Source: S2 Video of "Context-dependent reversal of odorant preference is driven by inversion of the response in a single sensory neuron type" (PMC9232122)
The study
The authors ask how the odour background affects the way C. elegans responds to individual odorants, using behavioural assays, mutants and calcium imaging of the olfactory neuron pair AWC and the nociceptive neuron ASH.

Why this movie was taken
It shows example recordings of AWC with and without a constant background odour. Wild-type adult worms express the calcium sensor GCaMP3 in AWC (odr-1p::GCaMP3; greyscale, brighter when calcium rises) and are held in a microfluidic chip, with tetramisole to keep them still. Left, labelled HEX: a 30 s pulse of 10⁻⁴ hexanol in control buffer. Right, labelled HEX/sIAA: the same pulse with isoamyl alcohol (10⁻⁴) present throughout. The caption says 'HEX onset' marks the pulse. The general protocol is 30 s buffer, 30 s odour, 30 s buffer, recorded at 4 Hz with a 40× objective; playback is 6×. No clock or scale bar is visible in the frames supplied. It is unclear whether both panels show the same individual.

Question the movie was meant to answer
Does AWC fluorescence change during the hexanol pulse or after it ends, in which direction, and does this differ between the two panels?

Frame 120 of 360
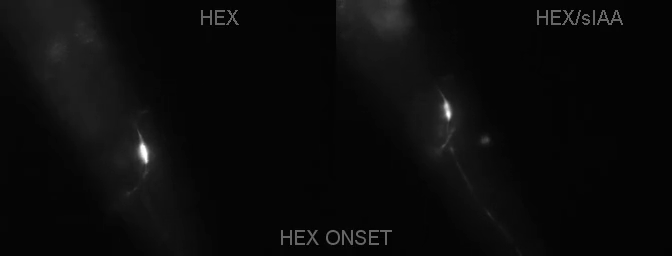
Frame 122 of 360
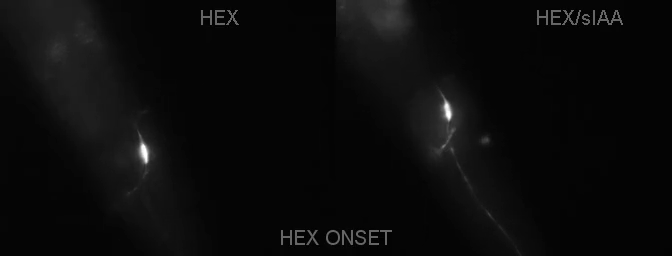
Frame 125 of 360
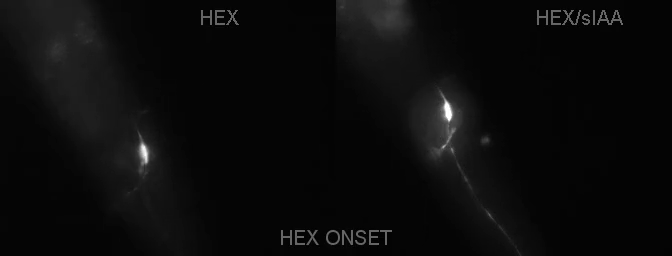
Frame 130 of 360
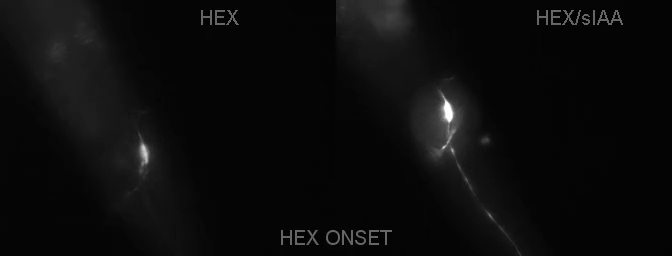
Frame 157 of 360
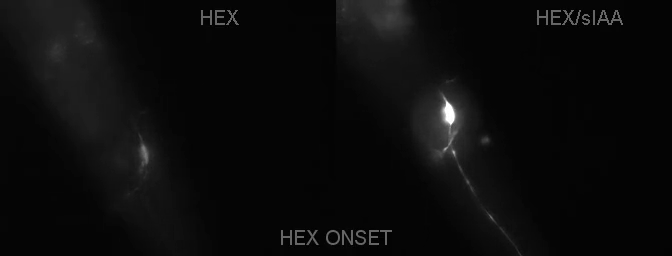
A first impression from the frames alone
A constant isoamyl alcohol background is associated with a reversed sign of the AWC hexanol response, not just a smaller one. Seen: during the same pulse the HEX soma and processes dim and stay low, while the HEX/sIAA soma and processes brighten from the first labelled frames. The rise is large in unsaturated processes while the neighbouring spot stays constant, so saturation, illumination or focus do not explain its direction. Established: attractive odours normally lower cGMP and calcium in AWC. Receptor occupancy or simple adaptation would predict a weaker fall or no response, not excitation. Inference: the background unmasks or favours a second hexanol pathway, or reverses the coupling of one pathway to cGMP. Being near the calcium floor could hide residual inhibition but cannot produce a rise.

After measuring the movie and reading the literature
Background odour flips a smell neuron's response
A worm smell neuron that normally quiets down when it meets hexanol switches on instead when a second odour is constantly present; the flip is real in this movie (one recording of each kind), and it is the main published result of the paper the movie comes from.

AWC is a C. elegans olfactory neuron that attractive odours normally quiet. The first reader noted that with isoamyl alcohol constantly present, the same hexanol pulse makes AWC brighten rather than dim, and inferred a second pathway or reversed coupling.

What the movie cannot test comes first: it holds one recording of each condition, with no mutants and no buffer-only switch, so cause and mechanism rest on the paper.

The observation holds, in 1 of 1 recording per condition. With the HEX ONSET label on from frame 120 to 240, the tracked soma falls 61% in HEX and rises 175% in HEX/sIAA. Both somata clip, so both changes are understated. In pixels that never clip the median ratio is 0.75 in HEX and 1.75 in sIAA. Reference spot and tissue change by 3% or less. Tissue neither shifts nor defocuses at onset. After removal HEX processes overshoot; sIAA ones fall below baseline, though slow bleaching may contribute. Against a clean picture, the sIAA soma centroid moves about 10 pixels, texture drifts slowly, and in HEX a small patch below the soma brightens briefly while the rest dims. That patch is unidentified and does not alter the main result.

The only other movie is behavioural. By rough counting, worms gather in the hexanol stripe without the background (0.74 to 0.82 of objects) and leave it with the background (0.42 to 0.13). This does not test AWC, because ablating AWC leaves avoidance intact.

The source paper reports the finding in its title and abstract. Figure 2A,B plots this experiment across neurons, some of which stay near zero in sIAA, and the text cites this video. The inversion survives unc-13 and unc-31; tax-4 abolishes both responses; odr-1 loses inhibition but keeps activation; odr-3 is inhibited instead. Isoamyl alcohol was in every channel and buffer-only runs were made, and other odours still lower calcium in that background. A reviewer's concern about lower F0 was answered with raw traces, whose figure I could not view.

The best explanation is the paper's: with the background, hexanol acts through an ODR-3-dependent route proposed to raise cGMP. The switch itself is open; a shared receptor and gap junctions are not excluded. A 2025 preprint from the same group confirms the inversion and adds GCY-12.

The finding is real, correctly read, and already the headline of its source. Score low.

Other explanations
1. Lower F0 in sIAA flips dF/F: <2%. For: F0 is lower in sIAA (here 38 against 74). Against: raw fluorescence rises, and its peak (115) exceeds the HEX baseline, though the panels may be different neurons; the authors added raw traces for this (S2C not viewable here).
2. Simple disinhibition, hexanol displacing IAA from a shared receptor: about 15%. For: predicts a rise from a low baseline; this movie cannot exclude it; the authors do not fully exclude a shared receptor. Against: activation persists in odr-1, whose F0 is not lowered by sIAA; benzaldehyde background also inverts, and an IAA/hexanol mixture does not activate.
3. Background dip or pressure artefact at the switch: <2%. For: the rise starts on the switch frame. Against: IAA in all channels including loading buffer, buffer-only runs made; other odour pulses in sIAA lower calcium; tax-4 is flat. The buffer-only data are stated, not shown.
4. Focus, drift, saturation or illumination: <1%. For: clipping, a drifting soma centroid and slow texture change exist. Against: checks.
5. Synaptic or peptidergic drive from other neurons: about 5%. Against: unc-13 and unc-31 keep the inversion. For: gap junctions remain possible.
6. A different odr-1p cell (such as AWB) on the right: about 2%. odr-1p also labels AWB (established knowledge). Against: labelled AWC by the authors and matches their population traces.

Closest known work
PMC9232122 (opened, read in part), the source paper and nearest: same observation, same interpretation, with population data and mutants. Nothing in the reported finding is left as new.
PMC12324235 (opened at selected passages): the same group's 2025 preprint confirms that nearly all wild-type AWC neurons are activated by hexanol in sIAA, and adds that GCY-12 is needed for the inversion only in AWC-OFF.
PMC8600271 (opened at selected passages): in AWB the sign of the response depends on IAA concentration through GPA-3 or ODR-3. Same: one neuron gives both signs. Different: concentration rather than background odour sets the sign, and the cell is AWB; AWC there keeps one sign at both doses.
PMC5676773 (not opened, abstract only): odour-evoked inhibition of fly sensory neurons; no background-dependent flip in the abstract.

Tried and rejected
Saturation as the cause of direction: rejected, unsaturated pixels give the same signs. Illumination or bleaching: rejected for the pulse, spot and tissue stable; a slow spot decline of 11% remains. Whole-field drift or focus step: rejected, shifts 0.1 px or less and no step at either switch; slow sIAA texture rise remains. Duplicate frames: none. 'All HEX processes dim': narrowed, one patch below the soma brightens briefly. Not run: whether both panels show one animal (cannot be settled from the pixels; the caption's 'a wild-type animal' suggests it). The proposed buffer-only switch in isoamyl alcohol is not among the movies.

